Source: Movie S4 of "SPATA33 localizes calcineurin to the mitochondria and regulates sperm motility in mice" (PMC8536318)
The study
The authors look for proteins that may bind the sperm form of the phosphatase calcineurin, make mice mutant for the candidate genes with CRISPR/Cas9, and examine their sperm and fertility. SPATA33 is one candidate. The sperm flagellum has three parts from the head outwards: midpiece (with the mitochondrial sheath), principal piece and end piece.

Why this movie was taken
It shows live sperm from homozygous Spata33 -11/-11 males (11-bp frameshift deletion; label in frame "Spata33 indel KO"). A separate movie shows heterozygous control sperm. Sperm from the cauda epididymis were filmed 10 min after incubation in TYH medium, with a high-speed camera on an upright microscope. Single panel, greyscale, sperm bright on a dark background; no fluorescent marker is described and the illumination mode is not stated. Recorded at 200 frames per second (5 ms apart), played at 20 frames per second (1/10 speed); 160 frames. No clock or scale bar is visible.

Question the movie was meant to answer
How do these mutant sperm swim, and how does each part of the flagellum move during the beat?

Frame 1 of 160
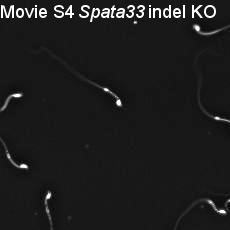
These mouse sperm, each a head driven by a single flagellum, have had about 10 minutes in TYH, a capacitating medium, too early for most to be expected to hyperactivate. Dynein motors slide the axoneme's microtubules along one another, and local resistance turns that sliding into bends that normally travel tailward, pushing the cell forward. Each part resists bending differently: the midpiece is wrapped in mitochondria and thick outer dense fibres, while the principal piece tapers inside a fibrous sheath. In the central cell, the thick midpiece scatters strongly and ends at a bright swelling about a fifth of the way along the tail, probably a retained cytoplasmic droplet near the midpiece–principal piece junction; the thinner principal piece fades beyond it.

In other work, sperm lacking sperm calcineurin have a stiff midpiece. The experiment asks whether losing SPATA33, a candidate calcineurin partner, does the same. Here the mutants have built complete-looking flagella, and their principal pieces range from nearly straight to strongly curved. Several midpieces are also curved, so stiffness need not mean straightness. A single frame cannot separate an active bend from a fixed one; the test is whether midpiece curvature reverses as the principal piece beats.

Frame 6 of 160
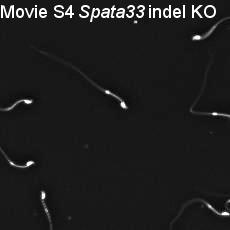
The mutant axonemes are actively beating: over 25 ms, about the time of a fraction of a beat, bends change shape and travel tailward along the principal piece. The cell at the right edge shows this best. The broad curve just beyond its droplet moves away from the junction and tightens into an almost angular turn, while the more distal tail straightens and swings over. Dynein-driven sliding is therefore powering sharp bends here, although a bend turning partly out of plane could look sharper than it is.

The midpieces are behaving differently. In the central cell, the midpiece keeps the same direction of curvature, only slightly flattened, while its principal piece forms a shallow S. The lower cell at the left edge also keeps its midpiece bend as its head pivots. The bottom cell's midpiece, however, nearly straightens as its head swings sideways, so these midpieces are not all locked. No clear reversal has appeared, but this interval is too short to call them stiff.

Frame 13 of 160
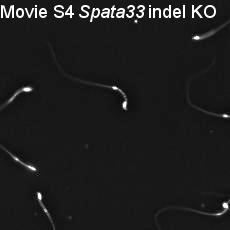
The axonemes keep sending bends down the principal piece, and the central cell's midpiece flexes with the beat without reversing. A bend rises just beyond its droplet within about 15 ms and then runs tailward, leaving the proximal principal piece almost straight. The midpiece bends the opposite way and deepens its existing curve from about 15° to 50°, swinging the head round, while the head's hook stays on the outer side of that curve. The right-edge cell's angular turn opens into a broad curve, so that sharp fold was transient.

The lower left-edge cell's midpiece appears to straighten within about 15 ms and then stay nearly straight for 20 ms. Its head narrows to a thin blade at the same moment. Mouse sperm heads are flat, so this cell is probably rolling onto its edge, which would hide a bend pointing toward or away from the viewer. True unbending is not excluded, but this straightening is weak evidence for a flexible midpiece. In the central cell, the flexing may come from midpiece dyneins or from passive loading by the principal piece; shape alone cannot distinguish them.

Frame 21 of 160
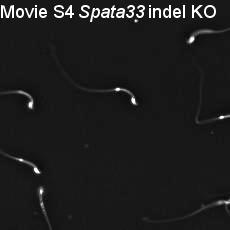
The axonemes complete more of the stroke, and two cells appear to swap the side of their midpiece bend by rolling over. The lower left-edge cell's midpiece stays nearly straight, its head still edge-on, for about 30 ms. It then curves to the side opposite its earlier bend within about 10 ms as the head broadens again. The upper right cell's shallow curve also flattens while its head narrows, then bends strongly the other way. In both, the head's hook changes side together with the bend and so remains on the outer side of the curve. A true reverse bend would leave the hook where it was; half a roll flips both. In other work, free-swimming mouse sperm roll about their long axis in step with the beat (PMC4354980). These flips therefore do not show midpieces bending both ways.

The central cell does not roll. Its midpiece unbends by about 15° for 20 ms, then re-bends the same way, while its principal piece forms an opposite bend beyond the droplet that broadens tailward. It flexes around a curved average rather than to both sides.

The right-edge principal piece again tightens into a near-right-angle turn, so dynein-driven bending there is strong.

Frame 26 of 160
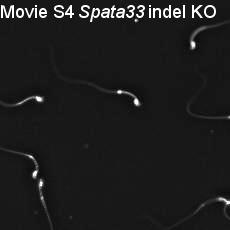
The axonemes send new bends tailward, while the midpieces change their curvature without changing side. In the central cell, the principal piece's older bend moves tailward, then a fresh S-shaped reversal appears beyond the droplet within about 10 ms. Its midpiece keeps the same curvature and flattens only in the last 10 ms, so principal-piece reversal need not carry the midpiece with it. The right-edge cell's angular turn also travels tailward and opens, confirming a propagating bend.

The upper left-edge midpiece unhooks, mostly within 15 ms, ending only shallowly curved on the same side as an opposite bend forms around its junction with the principal piece. The lower left-edge and upper right midpieces deepen the curves they took up after rolling, each with the head's hook on the outer side.

The bend's depth can therefore change greatly in these mutants, as the upper left cell shows, unless part of that change is also a roll. In every well-viewed cell, its direction relative to the hook does not change. That would fit a midpiece that resists reverse bending, but uneven dynein activity could give the same shape.

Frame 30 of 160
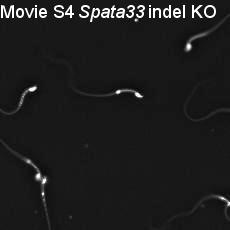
The axonemes keep launching alternating bends along the principal piece, while the midpieces mostly unbend without crossing to the other side. In the central cell, the midpiece flattens from a hook to a shallow arch, mostly within 10 ms, and then stays curved the same way. Over the same 20 ms its principal piece deepens and broadens the opposite bend beyond the droplet, and the older bend moves tailward. The right-edge principal piece likewise develops a reverse curve behind its large turn.

The lower left-edge midpiece holds its hook for about 10 ms, then opens quickly, carrying its head beside or over the bottom cell's head; contact could influence later motion. The upper right midpiece loses part of its curve, leaving the sharpest bend close to the head, but stays on the side it showed after rolling, with the hook still outermost.

These midpieces therefore flex in depth but each favours one side of its own head. That fits limited reverse bending, but equally a dynein bias or a three-dimensional beat seen in projection.

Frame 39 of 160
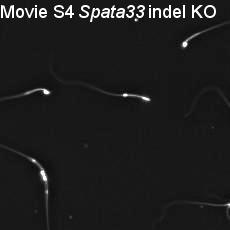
The axonemes complete another round of bend propagation, and the central cell's midpiece still bends only one way. It keeps a curve of about 35° until about 35 ms, tipping round as a whole so that the head swings, and then appears nearly straight in the last 10 ms. The head thins to a blade as this happens, so the cell is probably starting to roll onto its edge rather than simply unbending. Meanwhile the old opposite bend of its principal piece runs tailward, leaving the proximal part straight; a new bend then forms there and moves on, with another reversal behind it. So the principal piece renews its bends while the midpiece keeps its side.

The upper left-edge midpiece also hooks again toward its earlier side. The right-edge cell's large turn reaches the tail tip, followed by its opposite bend, so waves travel the full principal piece.

The two lower left heads slide from side by side into line and stay together, while that left-edge midpiece keeps a steady arc. Contact may restrain it, making it poor evidence for intrinsic stiffness.

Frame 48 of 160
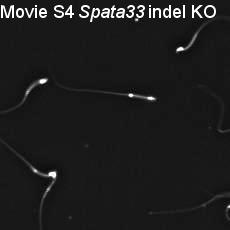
Several cells now look as if their midpieces straighten or reverse, but rolling explains this best. The upper right cell's midpiece straightens over about 30 ms as its head broadens and then narrows. Within another 10 ms it curves the opposite way while its principal piece makes a counter-bend. The head's hook moves to the opposite edge at the same time, so it stays on the outer side of the bend, as half a roll would leave it.

The lower left-edge midpiece also passes from its steady arc through straight to the opposite curve. Its head lies against the bottom cell's head, so the hook cannot be read; rolling, or a push from the neighbour's beat, could produce this.

The central cell's principal-piece bend runs tailward, leaving the proximal part straight. Its midpiece keeps only a shallow remnant of its usual curve and is straight by the end, and its head is at its thinnest here, as expected if the cell is turned edge-on. The upper left midpiece keeps its side as its principal piece counter-bends. Changes of side in projection are therefore not yet evidence that these midpieces can bend both ways.

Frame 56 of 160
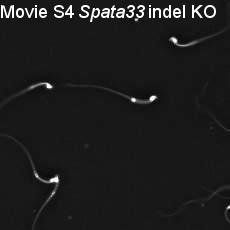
The central cell completes a roll: its midpiece, curved one way until recently and straight at the start of this interval, now curves the other way. The opposite curve appears within about 15 ms and then holds near 25°, lifting the head. The head broadens from its thin edge-on outline, and its hook comes out on the new outer side. The midpiece has kept its curve relative to the head while the whole cell turned over. As before, the principal piece forms a bend opposite to the midpiece just beyond the droplet and spreads it tailward, so this bend has changed side with the roll too.

The upper right midpiece deepens its new curve to about 50° and holds it. The upper left midpiece keeps its side, its curve tightening toward the head. The lower left-edge midpiece deepens its new curve as its principal piece forms a strong opposing bend. Its own axoneme may therefore contribute, although its head still touches its neighbour's.

Midpieces can thus be strongly curved and vary in depth, but curvature alone does not show that they can reverse.

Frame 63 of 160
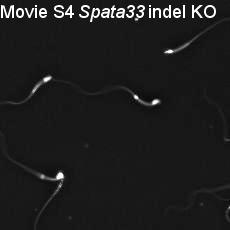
The axonemes launch a new round of principal-piece bends, and most of these midpieces respond by unbending, without reversing. In the central cell, the midpiece holds its curve for about 20 ms as the opposing principal-piece bend moves tailward. A fresh opposing bend then builds beside the droplet, mostly in the last 10 ms. The head tips down because the whole curved midpiece rotates: its curvature persists and even deepens near the middle. Head swing alone would therefore overstate midpiece flexion here.

The upper right midpiece opens from its hook mostly within 15 ms as a principal-piece counterbend forms and travels tailward, then becomes almost straight. The upper left midpiece also straightens within about 15 ms, but regains a shallow arch on its old side. The lower left-edge midpiece flattens while its principal piece's opposing bend runs tailward, its head still touching its neighbour.

These midpieces thus yield but show a side preference, which could reflect limited reverse bending, biased dynein activity or a three-dimensional beat.

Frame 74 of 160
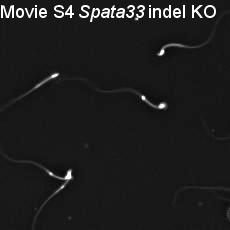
The axonemes complete roughly another beat. In the central cell, the principal-piece bend runs tailward, leaving the proximal part straight by 30–35 ms; a shallow reverse curve and then a new opposing bend form beside the droplet over the last 20 ms. This nearly restores the starting shape, giving a beat of about 55 ms, or 18 per second, that carries the head forward nearly half a midpiece length. Through this whole cycle its midpiece only deepens, to about 55°, and relaxes on the same side.

The upper right cell rolls again. Its midpiece stays nearly straight for about 35 ms with the head thin and edge-on. It then bends strongly to the side opposite its residual curve within about 10 ms, deepening as its principal piece counterbends. The head broadens and its hook switches to the new outer side, so this abrupt change does not show that the midpiece can bend both ways.

The upper left midpiece flattens to straight without reversing, while the lower left-edge midpiece keeps its side, its head still touching its neighbour.

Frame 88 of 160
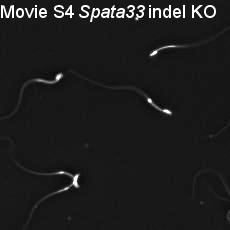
The axonemes complete about one more beat, and two more midpieces change their apparent side. The upper left midpiece, straight at the start, curves to the side opposite its earlier arch and forms an S with its principal piece. Its head's hook has moved with it to the new outer side, so this cell has probably rolled. The lower left-edge midpiece flattens as its principal piece straightens over about 25 ms. After another 20 ms it changes within about 15 ms to the opposite arch while the principal piece counterbends. Its head still touches its neighbour's, and the pair fans apart, so its hook cannot be read; rolling or contact may explain the change.

The central midpiece repeats its one-sided cycle: it deepens as the principal-piece bend runs tailward, then relaxes as a new bend rises at the droplet. Its head outline alternates between broad and narrow without the hook changing side, as in a cell that tilts with the beat but does not roll over. In other work, mouse sperm show such abortive rolls (PMC4354980).

The upper right midpiece holds its hook for about 25 ms, then opens without reversing.

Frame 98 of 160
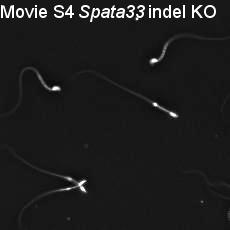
The axonemes keep sending bends tailward, and the upper right cell rolls once more. Its midpiece begins arched one way, opens over about 35 ms, then bends strongly the other way within about 15 ms as its principal piece forms an opposing bend. The head's hook changes side with it, keeping its place on the outer side of the curve. The previous flip came about 125 ms earlier, whereas this cell's principal piece has been launching a fresh proximal bend every 60–70 ms. It therefore beats about 15 times per second, little slower than the central cell, and turns over about once every two beats.

The central midpiece keeps its side and relaxes gently to about 40 ms, then appears to straighten within about 10 ms without passing straight. Its head outline again varies, so tilt may hide part of its curve.

The upper left midpiece deepens its curve over about 15 ms, then holds it, a slow or paused phase that does not show stiffness by itself. The lower left-edge midpiece's arch flattens while its head crosses its neighbour's.

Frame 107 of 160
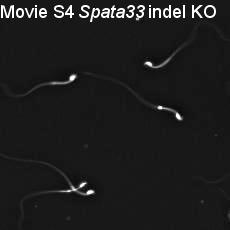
The axonemes begin new strokes, and two midpieces come out curved on new sides. In the lower left-edge cell, a strong bend builds in the proximal principal piece, while over about 30 ms the midpiece changes from a shallow arch to the opposite curve. Its head has come clear of its neighbour's, and the hook lies on the outer side of the new bend, so a roll is likely, although the midpieces still cross and may push on each other.

The central cell looks nearly straight along both its midpiece and the flagellum beyond the droplet for about 35 ms. In the last 10 ms its midpiece then curves to the side opposite the bend it held before straightening, as an opposing bend forms beside the droplet. The hook has again moved to the outer side. The straight phase is therefore better read as the cell passing through a roll, its beat plane near edge-on, than as a slow stroke.

The upper left cell's large bend runs tailward within about 30 ms. Its midpiece swings round and flattens, keeping its curve near the head. The upper right midpiece holds its new side throughout and deepens it to about 55°.

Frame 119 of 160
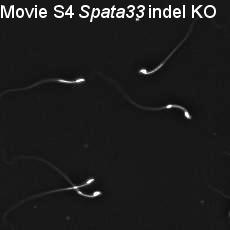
The axonemes renew their principal-piece bends while the midpieces deepen and relax on one side. In the central cell, an opposing bend at the droplet runs tailward, leaving the proximal part straight by 30 ms, and a new one forms about 40 ms after the first. This is faster than the earlier 55 ms beat, so its rhythm varies. Its midpiece deepens to nearly 50° by about 25–30 ms, eases by only about 10° as the new bend rises, and never passes straight.

The lower left-edge cell also runs nearly a full beat of about 50 ms. Its midpiece stays on the side it just took up, hooking most at 20 ms, with the head's hook on the outer side, although its neighbour still crosses it. The upper left midpiece keeps its side too, swinging round mainly as a unit. The upper right midpiece opens, then re-curves the same way.

With no cell clearly rolling over, none of the four midpieces changes side, although their principal pieces go through a new stroke. That fits a midpiece that does not reverse with each beat, whether from stiffness or from biased dynein activity.

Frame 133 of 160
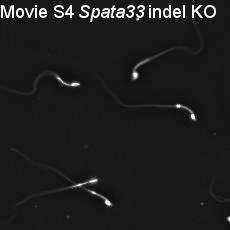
The axonemes drive further strokes, and two cells roll to their other face. The upper right midpiece straightens within about 10 ms, curves the other way over the next 15 ms and deepens to about 60 ms. Meanwhile its principal piece counterbends and sends that bend tailward, sharpening it. The head's hook switches side with the bend. This turn comes about 130 ms after its last one, again about two beats.

The lower left-edge midpiece opens its hook by 25 ms and stays nearly straight while its head thins to a blade. It then forms a shallow opposite arch as the head broadens with its hook on the new outer side. Its midpiece has slid largely past its neighbour, leaving the crossing on its principal piece, so direct pushing is a weak explanation and rolling a good one.

The central cell repeats its straight-proximal-tail phase after about 60 ms, near its earlier 55 ms beat. Its midpiece flattens by about 20° as a new bend rises beside the droplet, then re-curves on the same side. The upper left midpiece also keeps its side while its principal piece produces two strong bends.

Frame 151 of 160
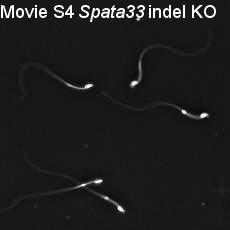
The axonemes keep driving strokes, and the central cell's midpiece changes its apparent side again. Its curve flattens over about 45 ms and stays almost straight to 75 ms while much of the principal piece also straightens and the head looks thinner. Within another 15 ms the midpiece curves the opposite way, lifting the head, as the principal piece forms a counterbend. The hook reappears on the new outer side. This follows the previous change of side by about 200 ms, several beats, so the cell rolls only now and then while its midpiece keeps one curve relative to the head.

The upper right midpiece straightens within 15 ms and reaches the other side over the next 15–30 ms, its hook turning with it, then holds that side. This comes only about 75 ms after its previous turn, so its rolls are not strictly regular.

The lower left-edge midpiece deepens its shallow new arch into a strong hook of about 50°, then largely opens by the end, all on one side. The upper left midpiece keeps its side as its principal-piece bend moves tailward.

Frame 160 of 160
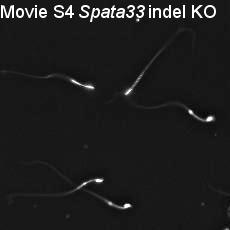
The axonemes finish the recording still beating, and the lower left-edge cell appears to roll once more. Its midpiece straightens within about 10 ms as its head narrows, then hooks the other way by 30 ms with the head's hook again on the outer side. Its neighbour crosses only its principal piece, so direct pushing on the midpiece is unlikely.

The central midpiece deepens its new curve for about 30 ms as the principal-piece bend runs tailward, then relaxes on the same side as a new bend rises. This mirrors its earlier one-sided cycle, as expected of the same curved midpiece seen from the other face.

The upper right midpiece keeps its curve near the head until about 30 ms, then straightens as the principal-piece bend sharpens tailward; its narrowing head suggests another turn toward edge-on. The upper left midpiece flattens, then regains a shallow curve on its old side.

These midpieces are not frozen, since their curves deepen and relax, but where the hook can be read they keep bending to one side of the head. That fits restricted midpiece bending; comparison with heterozygous controls must decide whether SPATA33 loss causes it.

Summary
Dynein sliding, resisted by the flagellum's elastic structures, produces bends that travel tailward and push these mutant sperm forward. Principal pieces beat throughout the 0.8 s, forming S-shapes and sometimes near-right-angle turns. The central cell advanced about five midpiece lengths, launching a new proximal bend roughly every 40–70 ms.

The midpieces keep a curve that deepens and relaxes but does not reverse with the beat. The central midpiece curves one way until about frame 47 (230 ms), the other way from 49 to 97, back from 107 to about 140, and over again from 149. It holds each side through several beats. The upper right midpiece changes about every two beats, at frames 18, 45, 70, 94, 122 and 136; the upper left one changes once, near frame 76; the lower left-edge one changes several times. Wherever the head can be read, its hook changes side with the bend and stays on the outer side of the curve, and the flat head often thins to an edge at the change. These are cells rolling over, not midpieces bending both ways.

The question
The mutants swim forward with normal-looking travelling bends in the principal piece, but their midpieces bend to one side only. In three mutant cells the hook lay on the outer side of the midpiece bend in 279 of 280 clear views. In the heterozygous movie the midpiece swings to both sides of a hook that stays put: in three well-tracked cells the hook was outermost in about half of clear views (57 of 109), and the bend changed side 24–32 times per second, against about 4–8 for the two most reliably tracked mutant cells, whose changes are rolls. Over 60 ms, about one beat, midpiece curvature typically varied by 60–77° in those controls and 27–42° in four mutant cells, rolls included. A second Spata33 mutant, the large deletion, shows the same fixed side where it could be read. So losing SPATA33 goes with a midpiece that flexes less and does not reverse, resembling sperm without sperm calcineurin, which have an inflexible midpiece (PMC12722626). The comparison rests on few cells, and shape cannot separate passive stiffness from one-sided dynein activity. End pieces are too faint to judge.

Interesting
First, rolling hides the defect. Mouse sperm roll in step with the beat, and some roll only rarely (PMC4354980); here a fixed midpiece curve on a rolling cell looks like slow reversal. The head's hook separates the two, and I am fairly confident of this reading. Three-dimensional imaging would test it.

Second, the midpiece is held bent rather than straight, always with the hook outside, while the proximal principal piece mostly bends the opposite way in the two best-traced cells. Probably the midpiece is set at one end of its normal range, as it would be if dyneins on one side stayed dominant or if it had stiffened in that shape. Demembranated mutant sperm, relaxed or reactivated with and without calcium, could distinguish these; my confidence is low.

Third, a swelling persists near the midpiece–principal piece junction in several cells. It is probably a retained cytoplasmic droplet, and it is equally plain in control sperm, so it is unlikely to explain the mutant midpiece.

